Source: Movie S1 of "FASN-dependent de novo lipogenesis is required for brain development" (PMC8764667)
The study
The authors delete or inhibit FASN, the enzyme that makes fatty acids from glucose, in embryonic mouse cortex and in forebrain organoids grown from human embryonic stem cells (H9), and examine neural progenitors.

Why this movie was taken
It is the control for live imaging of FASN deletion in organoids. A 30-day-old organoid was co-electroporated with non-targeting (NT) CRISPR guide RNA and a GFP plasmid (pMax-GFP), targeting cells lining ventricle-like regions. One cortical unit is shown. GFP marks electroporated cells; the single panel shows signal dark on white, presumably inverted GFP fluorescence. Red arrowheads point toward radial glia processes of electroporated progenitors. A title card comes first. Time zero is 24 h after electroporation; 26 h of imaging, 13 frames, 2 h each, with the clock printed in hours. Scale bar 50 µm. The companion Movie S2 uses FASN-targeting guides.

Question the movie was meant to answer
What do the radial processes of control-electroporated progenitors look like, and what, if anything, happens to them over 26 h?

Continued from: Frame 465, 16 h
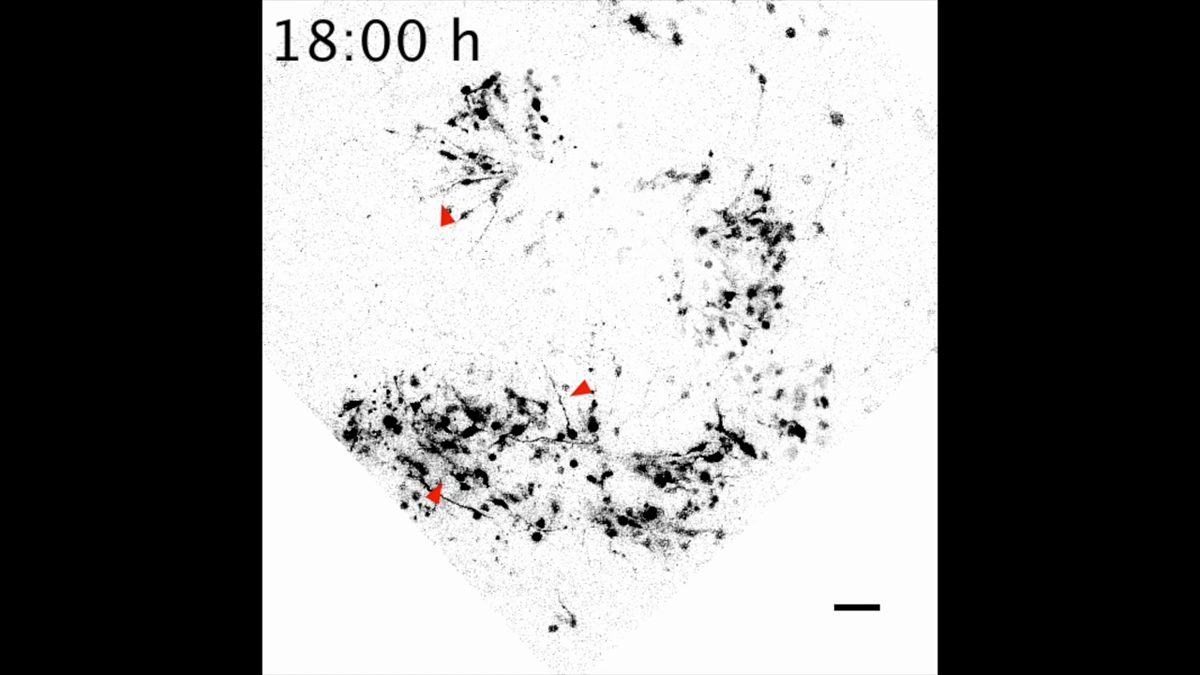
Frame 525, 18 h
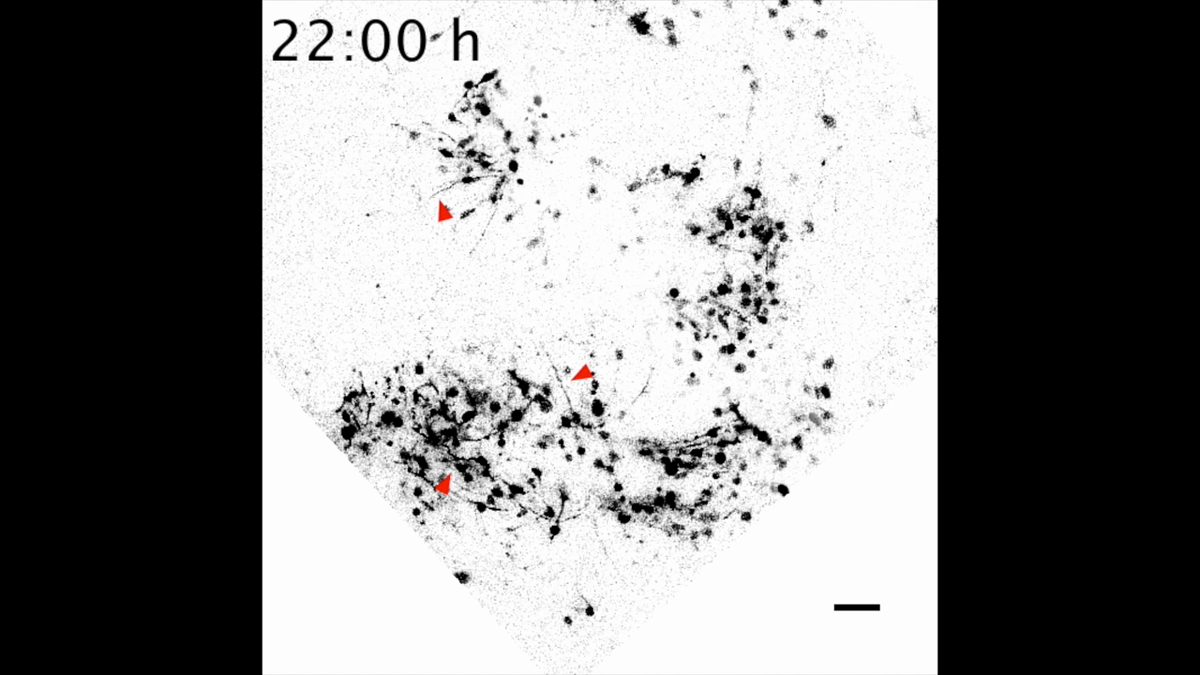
Control radial glia mostly keep their processes through 22:00. The arrowhead fibre dims and looks dotted at 20:00, then is traceable again over roughly 75 µm, though finer near its soma than at 18:00. The lower marked cell shows a thick process of about 50 µm again, the upper fan keeps its fibres, and short oblique processes return in the flank fan, so its bare look at 18:00 was mostly a matter of view. The beaded cell goes further: its stub is now a few separate rounded bodies above an oval soma, and most distal beads have faded. Breakdown seems to have reached the base, so losing a process can happen with non-targeting guides, perhaps through electroporation or imaging stress.

In the upper fan, a bright round cell appears by 20:00 where the processes converge, and remains at 22:00. Radial glia normally round up for mitosis at the apical surface, which fits that site. But smaller round bodies lie in a row beside it and no daughters are resolved, so a dying or fragmenting cell fits at least as well.

The stout cell slims without clearly advancing. Near the lower bundle, another cell gains a curved process of about 40 µm, through outgrowth or entry into the plane.

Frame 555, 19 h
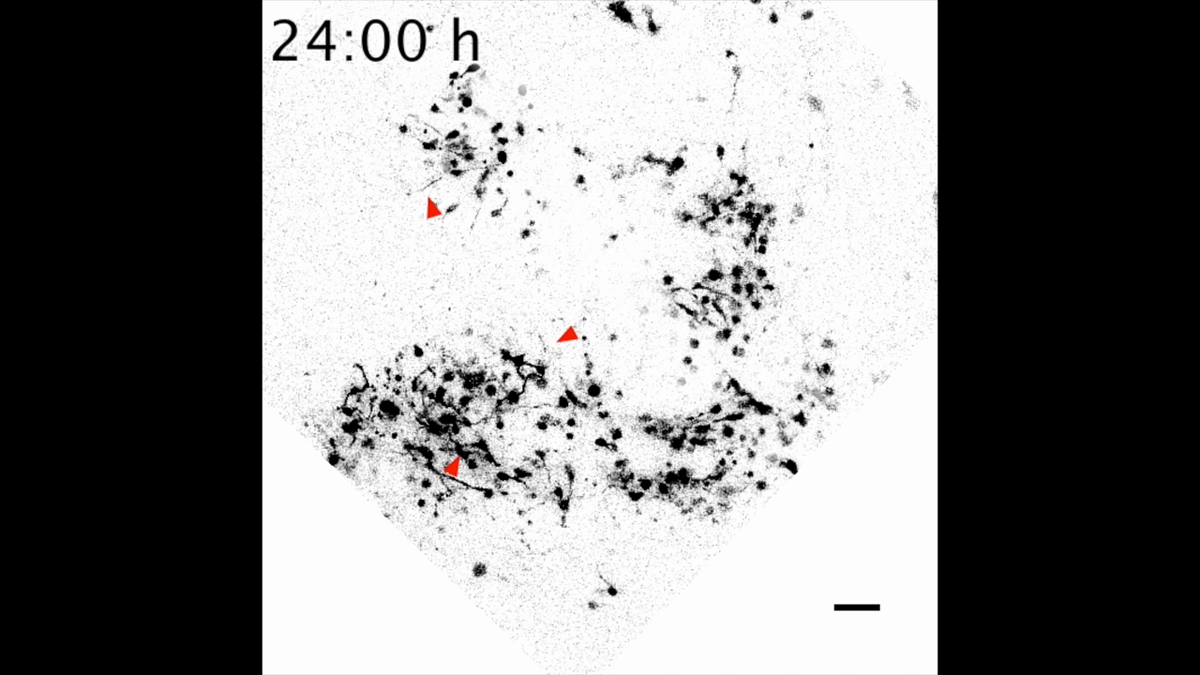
The beaded radial glial cell now looks like a cell that has lost its process. Its soma has gone from oval to round, and the bodies left from its stub form a broken row of beads reaching about 55-60 µm along the old path. Beads at this stage support fragmentation, but shape alone can't show whether the cell is dying.

The neighbouring arrowhead fibre, traceable at 22:00, is now only a faint distal piece beyond an elongated soma. Fibres in the upper fan also dim, so a change of plane is as likely as loss. Elsewhere, the short curved processes of the flank fan grow sharper among rounded somata. In the lower patch the marked cell keeps a thick process above its arrowhead, and a different cell's long fibre runs beneath it. A cell cluster bordering that patch shows sharper, thick, looping branches, through remodelling or better focus.

The round cell in the upper fan has now been visible at three time points spanning about 4 h without resolved daughters. That is long for mitosis, and the round bodies around it persist too, so I favour that reading less.

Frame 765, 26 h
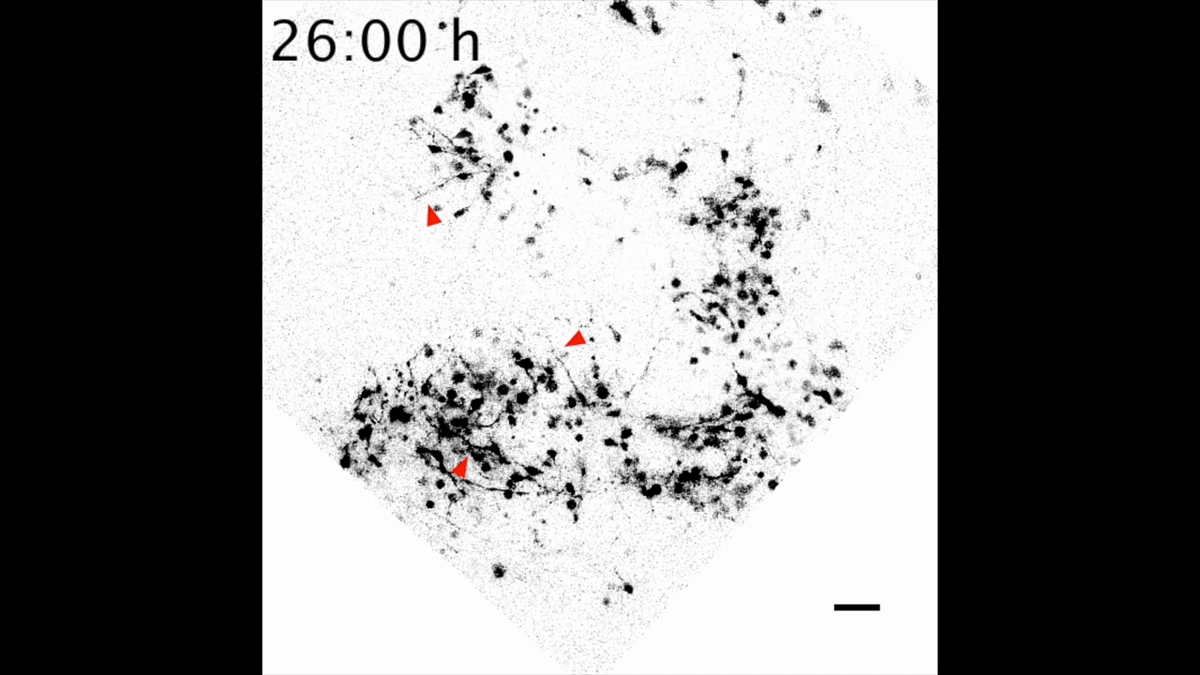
Control radial glia still carry long processes at 26:00, so targeting with non-targeting guides does not cause wholesale loss of radial shape. The fibre at the central arrowhead, reduced to a distal piece at 24:00, is traceable again over roughly 70-75 µm, and the upper fan's fibres sharpen with it. Both are therefore better explained by depth than loss. The authors' three closing traces are the 02:00 outlines laid down again, so their matching shape is not evidence of persistence. The cells beneath them are: a GFP-filled process lies along or just beside each trace, in the upper fan, at the central arrowhead and in the lower patch. Continuous identity is still uncertain in the crowded lower patch.

The neighbouring beaded cell does not recover: its round soma still sits below separate beads, making lasting fragmentation likely. The upper patch's broken thick process does not return either. The upper fan's round cell remains single over about 6 h, further weakening mitosis. The lower patch's branched cells look less extended, through remodelling, stress or focus. Overall, process maintenance is usual, with breakdown of some processes that comparison with FASN-targeted cells must allow for.

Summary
Radial glia in an organoid unit normally span the neuroepithelium, anchored apically at a lumen and extending a basal process outward. Cytoplasmic GFP reveals the shape of electroporated cells and any labelled progeny here. From 02:00 to 10:00, patches of elongated cells largely kept their order, with fans converging toward the unit's interior on opposite sides, while tissue drift and focus made thin fibres fade and return; the view at 04:00 was the odd one out. Long processes were present in all three marked regions at 26:00.

At least two processes failed. A slender one, about 100 µm long and continuous at 08:00, was beaded by 10:00; its beads thinned out by 18:00, and its soma was round by 24:00, without recovery. A thick process in the upper patch, smooth at 12:00, was beaded at 14:00 and a row of round bodies at 16:00. A neighbour of the slender cell kept a fibre still traceable over 70–75 µm at 26:00. The stout branched cell repeatedly changed shape without clear migration. Between 14:00 and 18:00 both right-flank patches moved about 75 µm together, by tissue slippage or image reassembly; the fan there looked bare at 18:00 but showed short oblique processes again from 20:00. No division was resolved.

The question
The movie answers this partly. Control radial processes are mostly slender, gently curved and largely unbranched, with traceable lengths of roughly 50–100 µm, and many lie parallel or converge within a patch. Long processes remain throughout: at 26:00 a process lies at or beside each authors' trace. The closing traces are themselves the 02:00 outlines reused, so only the cells beneath them count. Bending, intermittent fading and small swellings occur, and some processes bead and break, so maintenance is typical but not universal. Two-hour intervals, drift and crowding prevent continuous tracking, especially in the lower patch, and apical or basal identity is unproven.

In Movie S2, with FASN guides, many processes radiate from a dense core at 02:00, but by 26:00 mainly separate dots remain, including along the reused traces. Detectable fibre length fell by roughly 80–90% there, against at most about a third here. This is one unit each, and overall signal also fell in Movie S2, so the contrast is suggestive.

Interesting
First, the slender process broke up along its shaft while its distal end stayed in place, next to an intact neighbour. This could be cell-autonomous degeneration rather than retraction from the tip. Similar beading is widespread in Movie S2, so FASN targeting may increase how often a stress response seen in controls occurs. I am fairly confident of the beading, less so that membrane was severed. Membrane-targeted GFP, a caspase reporter and faster z-stacks would test it.

Second, compact round bodies rose from about 30 at 02:00 to 50–70 by 22:00–26:00 across the unit, while fibres mostly remained. Phototoxicity, electroporation stress, fragments, differentiation or focus could each explain this; confidence in the rise is moderate, in any cause low. Lower light doses, unimaged controls, and SOX2, DCX and cleaved caspase-3 staining would separate them.

Third, fans converge toward the interior, yet the lower patch also sends long fibres inward and others along the tissue. The unit may hold several apical surfaces, or displaced cells with altered polarity; confidence is low to moderate. Staining ZO-1 at the apical junctions and laminin at the basal side, in three dimensions after imaging, would assign each end.

